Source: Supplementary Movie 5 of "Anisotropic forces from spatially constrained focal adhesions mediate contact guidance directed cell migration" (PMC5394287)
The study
The authors plate breast and pancreatic carcinoma cells on collagen-coated substrates, either flat or with parallel submicrometre ridges and grooves that model aligned collagen fibres, and study how cells sense and respond to this topography (contact guidance).

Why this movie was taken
It compares a panel of lines chosen to span epithelial to mesenchymal phenotypes on the same aligned pattern (for this panel, ridges and grooves each 800 nm wide). Six labelled panels. Top row, human breast carcinoma: T47D, MDA-MB-468, MDA-MB-231. Bottom row, pancreatic carcinoma: KPC (primary line from a mouse tumour), AsPC-1 and MIA-PaCa-2 (both human). No drug treatment is mentioned. Greyscale transmitted-light images, apparently phase contrast, with no fluorescent marker visible. Cells were plated overnight before imaging. The ridges are not resolved and their direction is not marked in the frames. Frames are 10 min apart; the printed clock runs from 0 to 150 min. Scale bar 50 µm.

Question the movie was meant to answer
How do the shape, orientation and movement of cells on the aligned pattern compare between the six lines?

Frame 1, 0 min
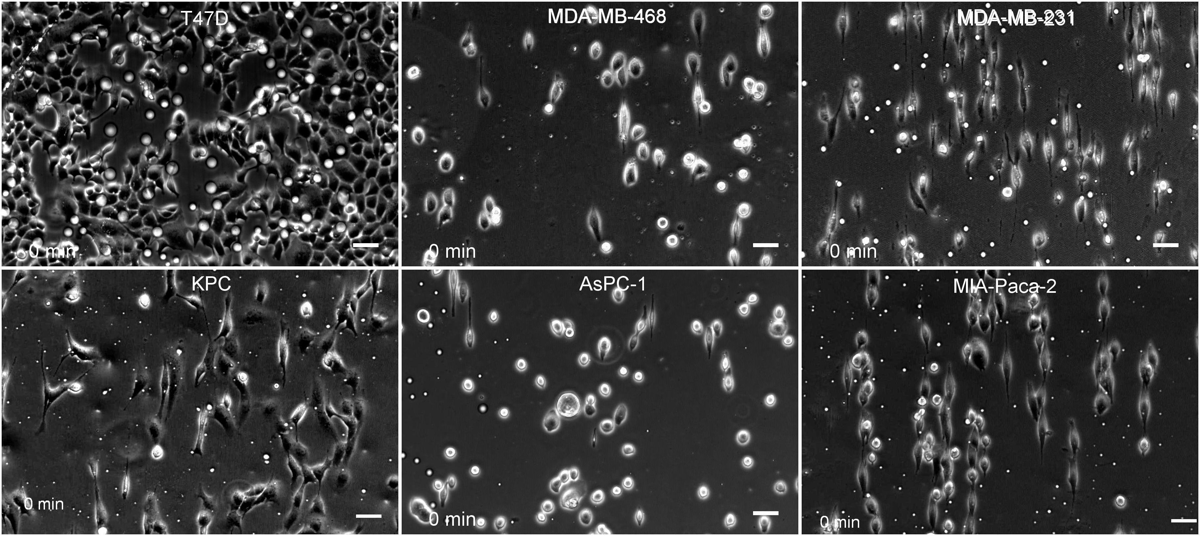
These carcinoma cells grip collagen mainly through integrins, which link through focal adhesions to contractile actomyosin. Studies of contact guidance show that narrow ridges can restrict adhesions to grow lengthwise, so stress fibres, traction and protrusion become biased along one axis. Cadherin junctions can compete by pulling cells toward their neighbours. The experiment asks how that balance differs across epithelial to mesenchymal phenotypes.

After overnight attachment, the lines already differ. T47D cells hold together as a cobblestone sheet with gaps and no obvious common axis, though their crowding could itself limit alignment. MDA-MB-468 and AsPC-1 cells are mostly rounded or oval, with halos suggesting limited spreading, yet a few have become spindles or extended tails. MDA-MB-231 cells are largely narrow spindles, many with long, thin processes along one shared axis, which is probably the ridge direction. MIA-PaCa-2 cells taper along a similar axis and line up in head-to-tail files, perhaps because they share tracks or descend from dividing neighbours. KPC cells spread further; many elongate along that axis, but others branch or link up obliquely, so alignment is incomplete.

Guidance has therefore already shaped several populations, but one frame cannot show whether the aligned cells are migrating or which end leads.

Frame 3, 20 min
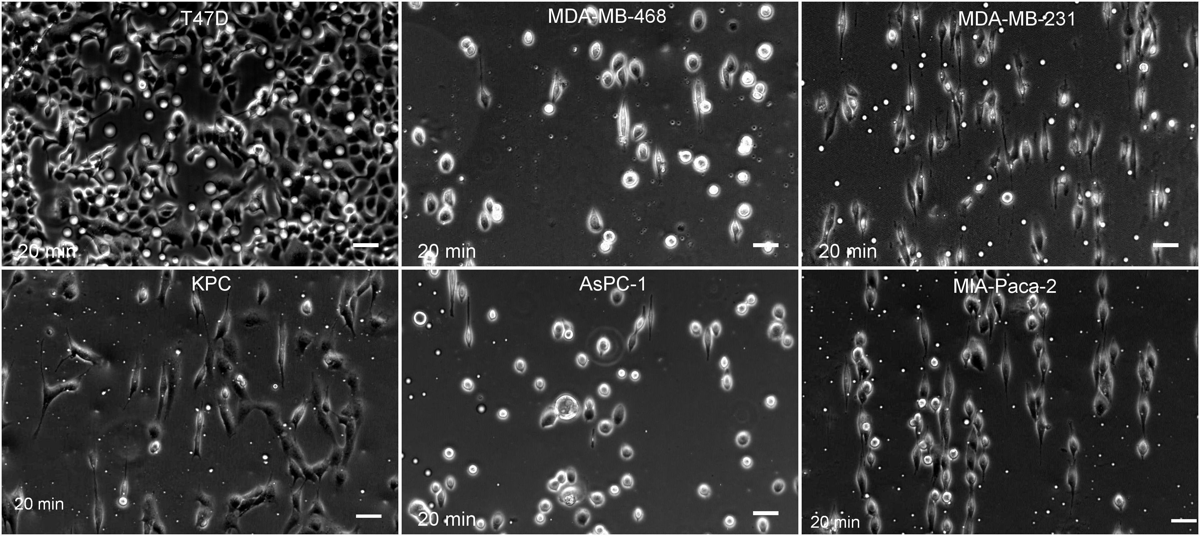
Adhesion in MDA-MB-468 turns out to be changeable: over 20 minutes, individual cells take up or lose the guided shape. Near the centre of the panel, one oval cell lengthens into a spindle along the common axis, probably because new adhesions and protrusions at its ends now outpull its cortex. Nearby, a tapered cell and an irregularly spread one round up within the first 10 minutes and stay round, and a spindle lower down shortens into a teardrop. Rounding could mean entry into mitosis or loss of grip; no division is visible to decide. One already round cell jumps roughly 100 µm in 10 minutes, too fast for crawling, so it was probably loose and drifted.

MDA-MB-231 spindles shift modestly and reshape while keeping their axis. MIA-PaCa-2 files persist, AsPC-1 barely moves, and T47D stays a sheet. KPC cells keep both aligned and oblique contacts; their dimmer halos partly reflect imaging, so I would not read them as spreading. Sustained migration cannot yet be judged.

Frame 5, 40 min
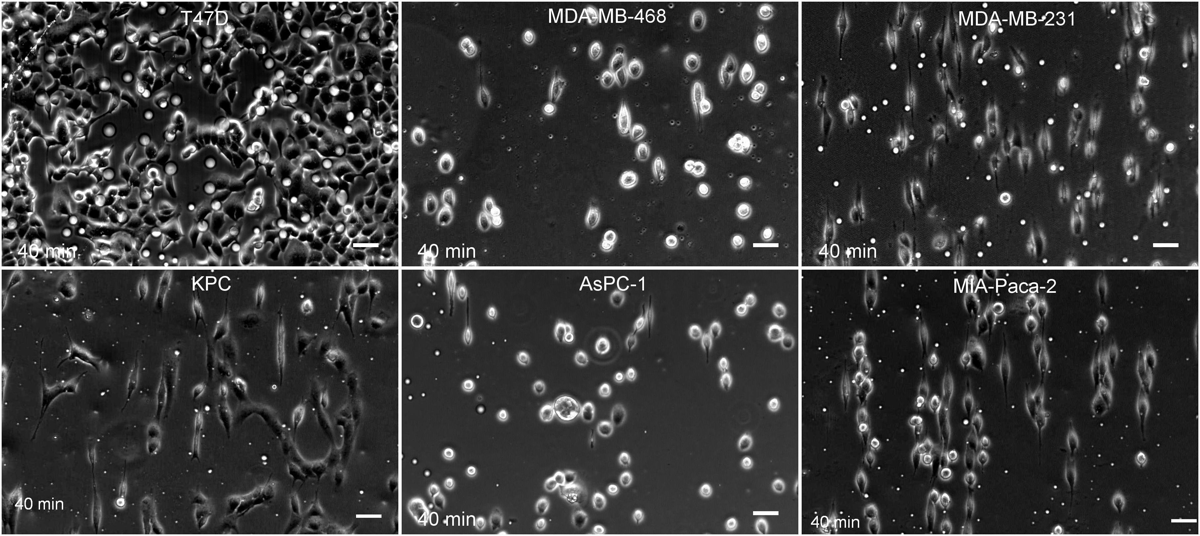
MDA-MB-231 cells keep reworking their attachments without giving up the guided axis. In the upper middle of the panel, a cell in a small cluster is compact and round at 30 min; by 40 min an elongated, possibly two-cell figure lies there along the common axis. If this is the same cell, it re-spread within 10 minutes, as expected if the ridges keep steering new adhesions. Just below, a spindle advances roughly 20 µm along the axis over the interval while a close neighbour hardly moves. Motility is therefore uneven from cell to cell, yet the line as a whole already stands out: local displacement averages about 6 µm per 10 minutes along the axis and about 1 µm across it, against roughly 1-2 µm along it in the other lines.

Guided shape is also reversible in MIA-PaCa-2. One cell in the upper group has rounded up by 30 min and stays round; another, in a short file, shortens by 40 min. Mitotic entry or detachment could explain either. The MDA-MB-468 spindle noted earlier keeps its length, while a tight clump of that line starts to flatten. In AsPC-1 one compact cell begins to move, about 15 µm along the axis; KPC retains oblique links. T47D's altered contrast partly reflects focus.

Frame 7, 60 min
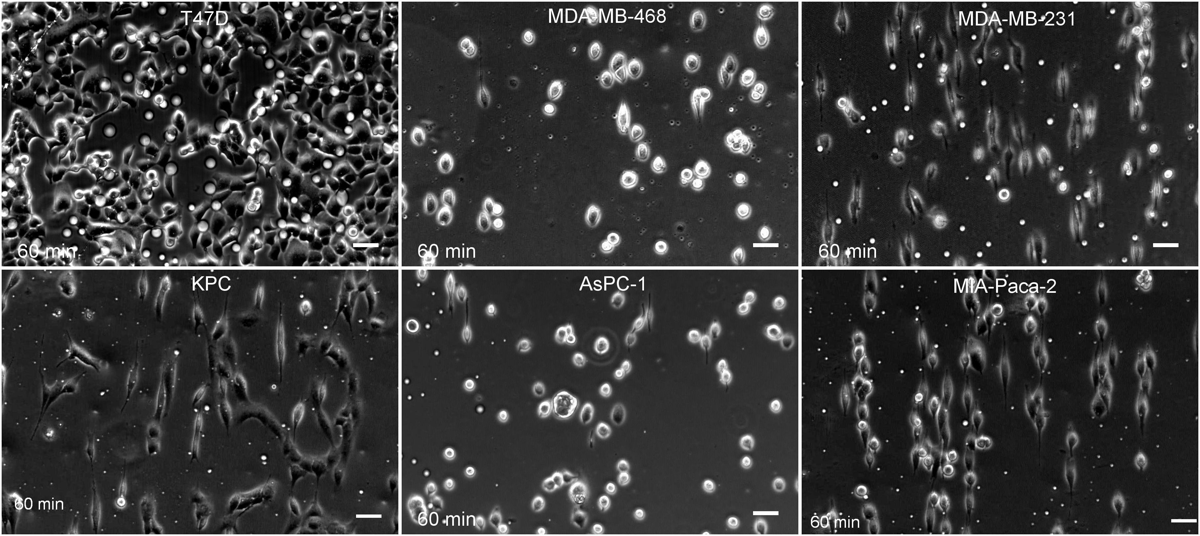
Guided shape and displacement along the ridges prove partly separable. In MDA-MB-468, several tapered cells lose length: one beside a rounded neighbour shortens by 50 min, the spindle that formed by 20 min pulls in from about 60 to 40 µm by 60 min, and a tailed cell in the lower middle first stretches its tail, then becomes oval. Contractile tension has probably outpulled sparse end adhesions; with no division visible, mitotic rounding seems less likely for cells that stay oval. Conversely, a round cell at the lower edge shifts 25-30 µm along the axis and becomes tapered, consistent with gaining traction, although passive drift could contribute. The flattening clump resolves into about five touching cells.

One compact AsPC-1 cell left of the centre moves roughly 25 µm along the axis, so pronounced elongation is not required for displacement. In MDA-MB-231, a compact cell or pair lengthens obliquely while most neighbours stay aligned, showing that guidance is a bias. One MIA-PaCa-2 spindle in the leftmost file rounds by 50 min, but most files and KPC's oblique contacts persist. The T47D sheet starts to open: cells draw into tighter groups and gaps widen, probably as cortical and junctional tension outpulls their hold on the collagen.

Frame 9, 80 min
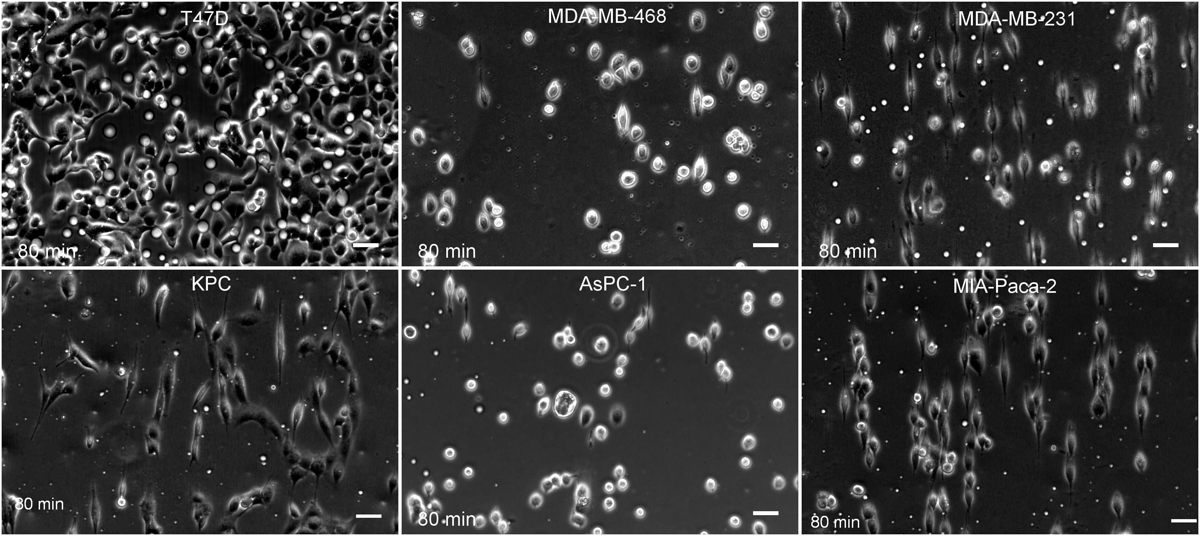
An MDA-MB-231 cell divides. A sphere just below the central spindles, fully round since 20 min, splits between 60 and 70 min into two touching bright daughters set obliquely to the common axis; by 80 min both have begun to flatten but not to elongate. Its earlier rounding was therefore mitotic. In other cells, daughters re-spread along retraction fibres into the mother's footprint (PMC7614879), so the ridges may guide these two again only as their grip returns.

MDA-MB-468 cells regain the guided shape without dividing. In a trio of compact cells right of the panel's centre, one round cell becomes a teardrop by 70 min and a spindle along the common axis by 80 min, while its two neighbours stay compact; new adhesions probably survive mainly along the ridges. The cell near the lower edge continues along the axis and has mostly left the field, which favours crawling over the drift I considered earlier. By contrast, a lone round cell is gone by 70 min as a third cell joins a nearby pair about 90 µm away, probably after drifting while loosely attached.

The moving AsPC-1 cell advances about 30 µm further along the axis and stays compact. T47D gaps widen a little more, while KPC's oblique links and MIA-PaCa-2 files largely persist.

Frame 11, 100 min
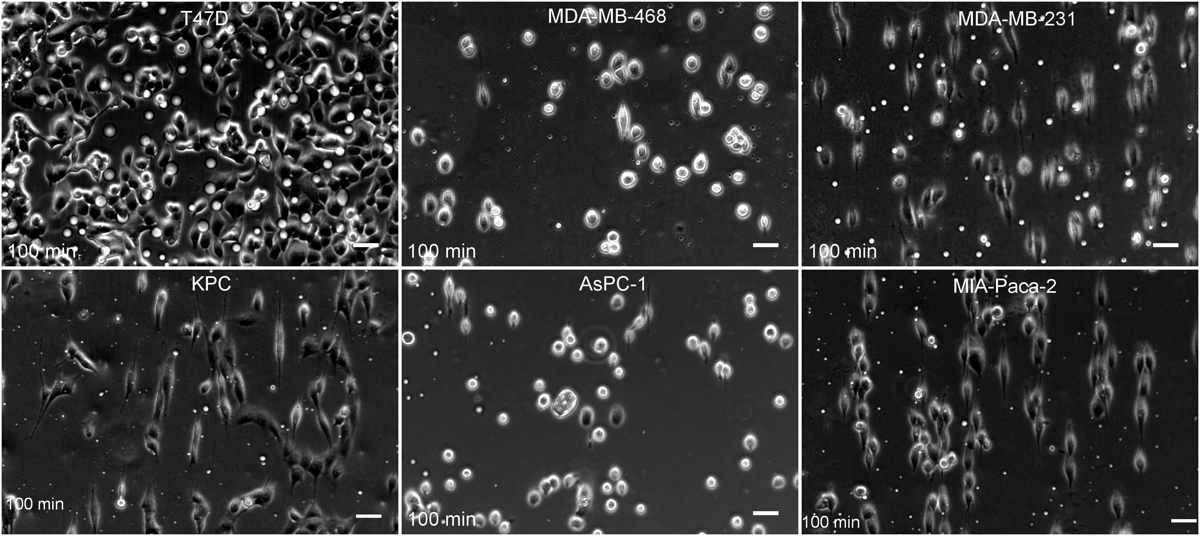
The newly divided MDA-MB-231 daughters recover the guided shape within 30-40 minutes of separating. They were flat and unpolarized at 80 min; by 90 min elongated cells occupy their place, and by 100 min they and their neighbours form a cluster of roughly parallel spindles near the common axis. Individual identities blur where cells touch, but the ridges have evidently steered re-spreading after mitosis.

Non-dividing cells switch too, in opposite directions. Near the centre of the panel, a bright, round cell flattens into an oval by 90 min and draws out into a spindle along the shared axis by 100 min, shifting roughly 15-20 µm along it. Just beside it, a spindle that keeps its tapered form at 90 min is round by 100 min, having barely moved, with a long thin process still running from it along the axis. Rounding could be mitotic entry or release of end adhesions, and nothing yet decides. Another cell or pair remains oblique.

In MDA-MB-468, the newly formed spindle in the trio has pulled back to an oval, although other spindles persist. The AsPC-1 cell advances about 20 µm more, making about 95 µm since 20 min without becoming a spindle. T47D cells retract further and their gaps widen; KPC's oblique links and the MIA-PaCa-2 files show little change.

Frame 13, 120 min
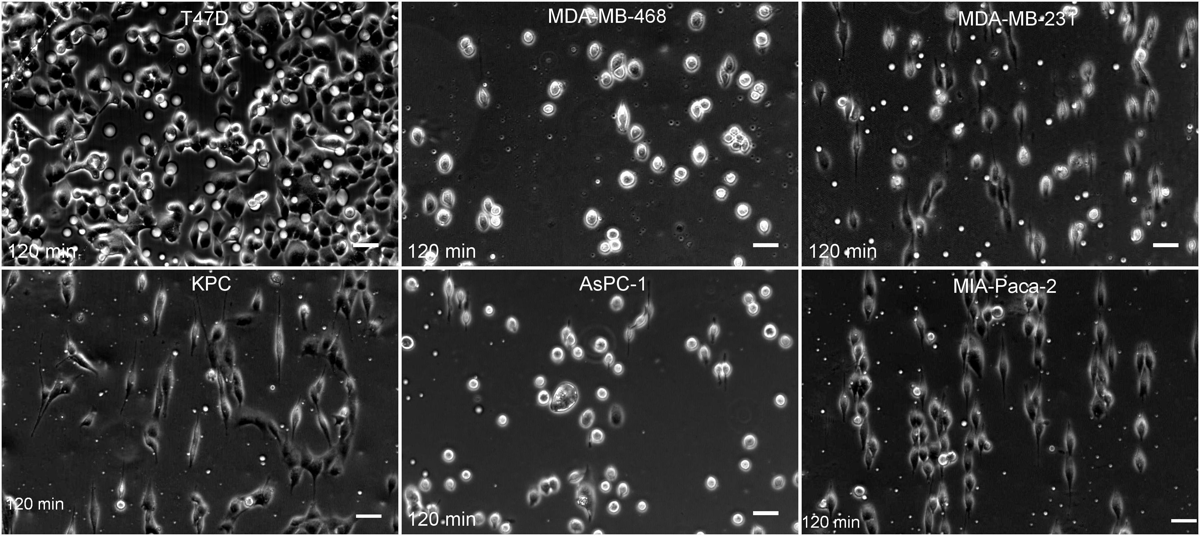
MDA-MB-231 cells recover the guided axis without dividing. Near the centre of the panel, a round cell, probably the one that had just rounded at 100 min, becomes egg-shaped and tapers at one end while shifting about 20 µm along the axis, toward its thin remaining process. Temporary release of end adhesions therefore fits better than the mitotic entry I left open; adhesion surviving better at one end would also give it a lead. The persistent oblique cell or pair lengthens and swings closer to the axis, as expected if off-axis adhesions fail more often. The cluster containing the recent daughters keeps its long, parallel form, but a separate spindle to one side shortens to a compact oval, probably because contraction outpulls its grip.

Several MDA-MB-468 spindles also shorten. In MIA-PaCa-2, what is probably the upper-group cell that rounded by 30 min is still a single sphere, making an ordinary, uninterrupted mitosis less likely; its neighbours' files persist. The compact AsPC-1 cell has turned back by about 10 µm, so its polarity was reversible, while a tailed AsPC-1 cell moves some 15 µm along its own process. T47D gaps widen again, now more than one and a half times their area at 40 min; KPC changes little in overall organisation.

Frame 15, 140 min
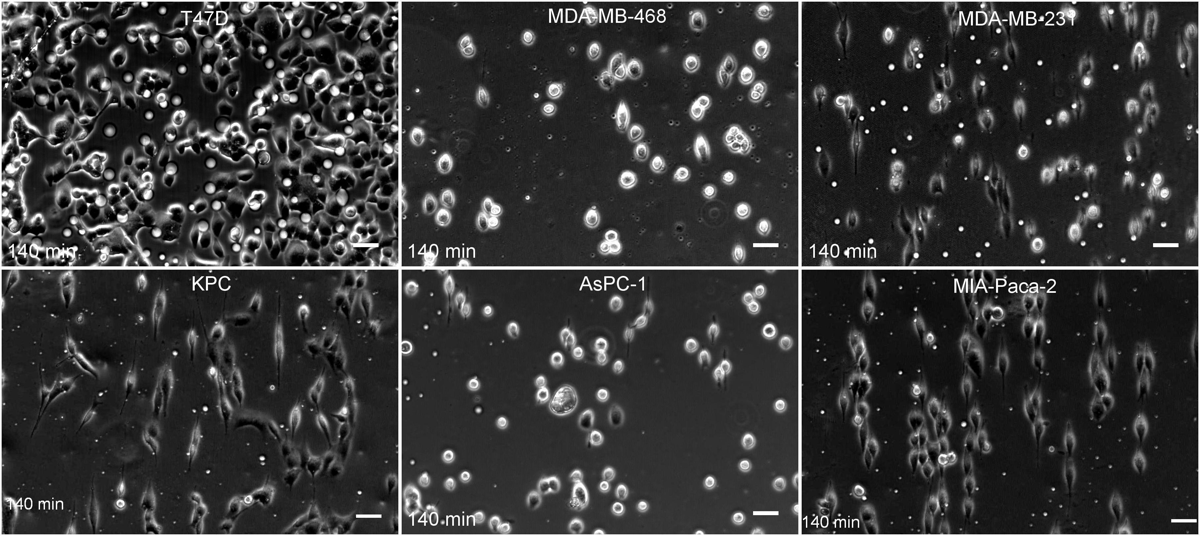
MDA-MB-231 cells keep cycling between gripping the ridges and letting go, sometimes within 10 minutes. Near the centre of the panel, a tailed spindle shortens to a compact oval by 130 min, then draws out along the axis again by 140 min. Such quick recovery without division suggests end adhesions failed and re-formed. The egg-shaped cell below it has rounded again with little displacement, so the recovery and lead I described at 120 min were brief. Lower down, one member of an aligned pair rounds by 130 min and stays round; mitosis remains possible. Toward the left, a long figure resolves into a compact cell separated from its neighbours below, probably as a shared contact or tail released. Four cells now sit in an arc across the axis, perhaps held by contacts that oppose guidance.

In MDA-MB-468, an oval cell tapers along the axis, whereas an irregularly spread AsPC-1 cell or cluster compacts. The T47D sheet stays broken into compact groups, but its gaps have nearly stopped widening, as if adhesion and tension had come back into balance. The MIA-PaCa-2 files and KPC's links persist.

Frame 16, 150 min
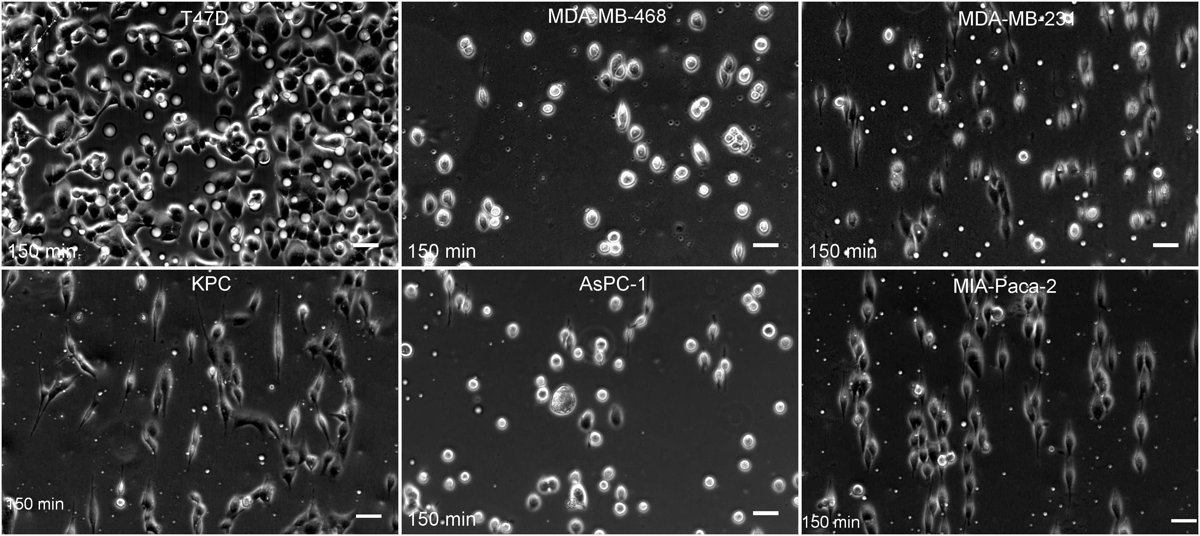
Individual MDA-MB-468 cells remain able to adjust their shape within 10 minutes, while the six populations keep their own organisation. Near the panel's lower right corner, an oval cell draws out into a more pointed spindle along the common axis, probably as its end adhesions hold against cortical tension. Right of centre, an existing spindle stays long but tilts slightly off the axis and shifts roughly 10 µm, so elongation need not lock a cell exactly to the ridges. In MDA-MB-231, the formerly egg-shaped cell is a bright sphere again, much like the cell that divided earlier, so mitotic entry is once more possible, but nothing decides it here.

MDA-MB-231 spindles, MIA-PaCa-2 files and KPC's mixed contacts are largely retained; T47D remains in compact groups with wide gaps. Over 150 minutes, the lines differ in both alignment and movement. MDA-MB-231 is clearly the most motile and moves mainly along the axis, whereas MIA-PaCa-2 cells are equally well aligned but largely stay put, so alignment alone does not set a cell crawling. Differences in crowding and grip limit the comparison.

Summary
Carcinoma cells hold collagen through integrin adhesions pulled by actomyosin. Adhesions probably last longest along the ridges, so tension and protrusion favour that axis, while neighbour contacts and cortical tension oppose it. At 0 min, after overnight attachment, most MDA-MB-231 cells were spindles and MIA-PaCa-2 cells formed tapered files on one shared axis. KPC mixed aligned and oblique cells, MDA-MB-468 and AsPC-1 were mostly compact with a few tapered cells, and T47D was a cobblestone sheet.

Individual cells then gained and lost the guided shape. MDA-MB-468 cells repeatedly stretched or rounded, including one that became a spindle by 80 min and an oval by 100 min. MDA-MB-231 cells switched within 10–20 min. One MDA-MB-231 cell, a sphere from 20 to 60 min, divided by 70 min, and its daughters had joined a cluster of spindles by 100 min. MIA-PaCa-2 files lasted to 150 min and KPC kept some oblique links. From 40 to 130 min T47D cells drew into tighter groups, and open gaps grew from about 9% to 14% of the field, then levelled off.

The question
The movie answers this largely. MDA-MB-231 and MIA-PaCa-2 align most consistently, KPC aligns incompletely, MDA-MB-468 and AsPC-1 align only in a minority, and T47D shows no common axis. Movement separates the lines differently. MDA-MB-231 shifts by about 5 µm per 10 min along the axis and 1 µm across it, in both directions along it; the other five average below 2 µm along it. MIA-PaCa-2 is thus aligned but nearly stationary. One compact AsPC-1 cell is an exception to its line, moving about 95 µm along the axis between 20 and 100 min before turning back. In Supplementary Movie 1, MDA-MB-231 motion is likewise biased along the pattern on aligned ground but not on flat ground. This fits reports that guidance strengthens with mesenchymal state (PMC11699613), with crowding and weak spreading as confounders. Ranking among the five slower lines is not secure, and the movie has no flat control of its own.

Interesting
First, MDA-MB-468 loses alignment steadily from 0 to 150 min and T47D retracts, whereas MDA-MB-231 and MIA-PaCa-2 show no clear change and KPC becomes somewhat more aligned. Loss of grip in the more epithelial lines, perhaps from imaging stress, is a guess. The T47D retraction is not focus alone, because round bodies in the field stay sharp after 40 min. Compare imaged with unexposed fields, using labelled paxillin and controlled temperature.

Second, a roughly 50 µm AsPC-1 body, spherical at 0 min, becomes irregular by 80 min and oval by 120–150 min without visibly dividing. It could be a giant polyploid cell, a cell-in-cell structure or a tight cluster. The shape change is clear, its identity is not. Nuclear and membrane dyes would decide.

Third, KPC cells form a curved chain around a cell-poor space, clear at 40–80 min and partly interrupted by 150 min. Junctional tension may locally override ridges. I am moderately sure of the arrangement, but the mechanism is a guess. Block cadherin or cut contacts by laser and watch realignment.

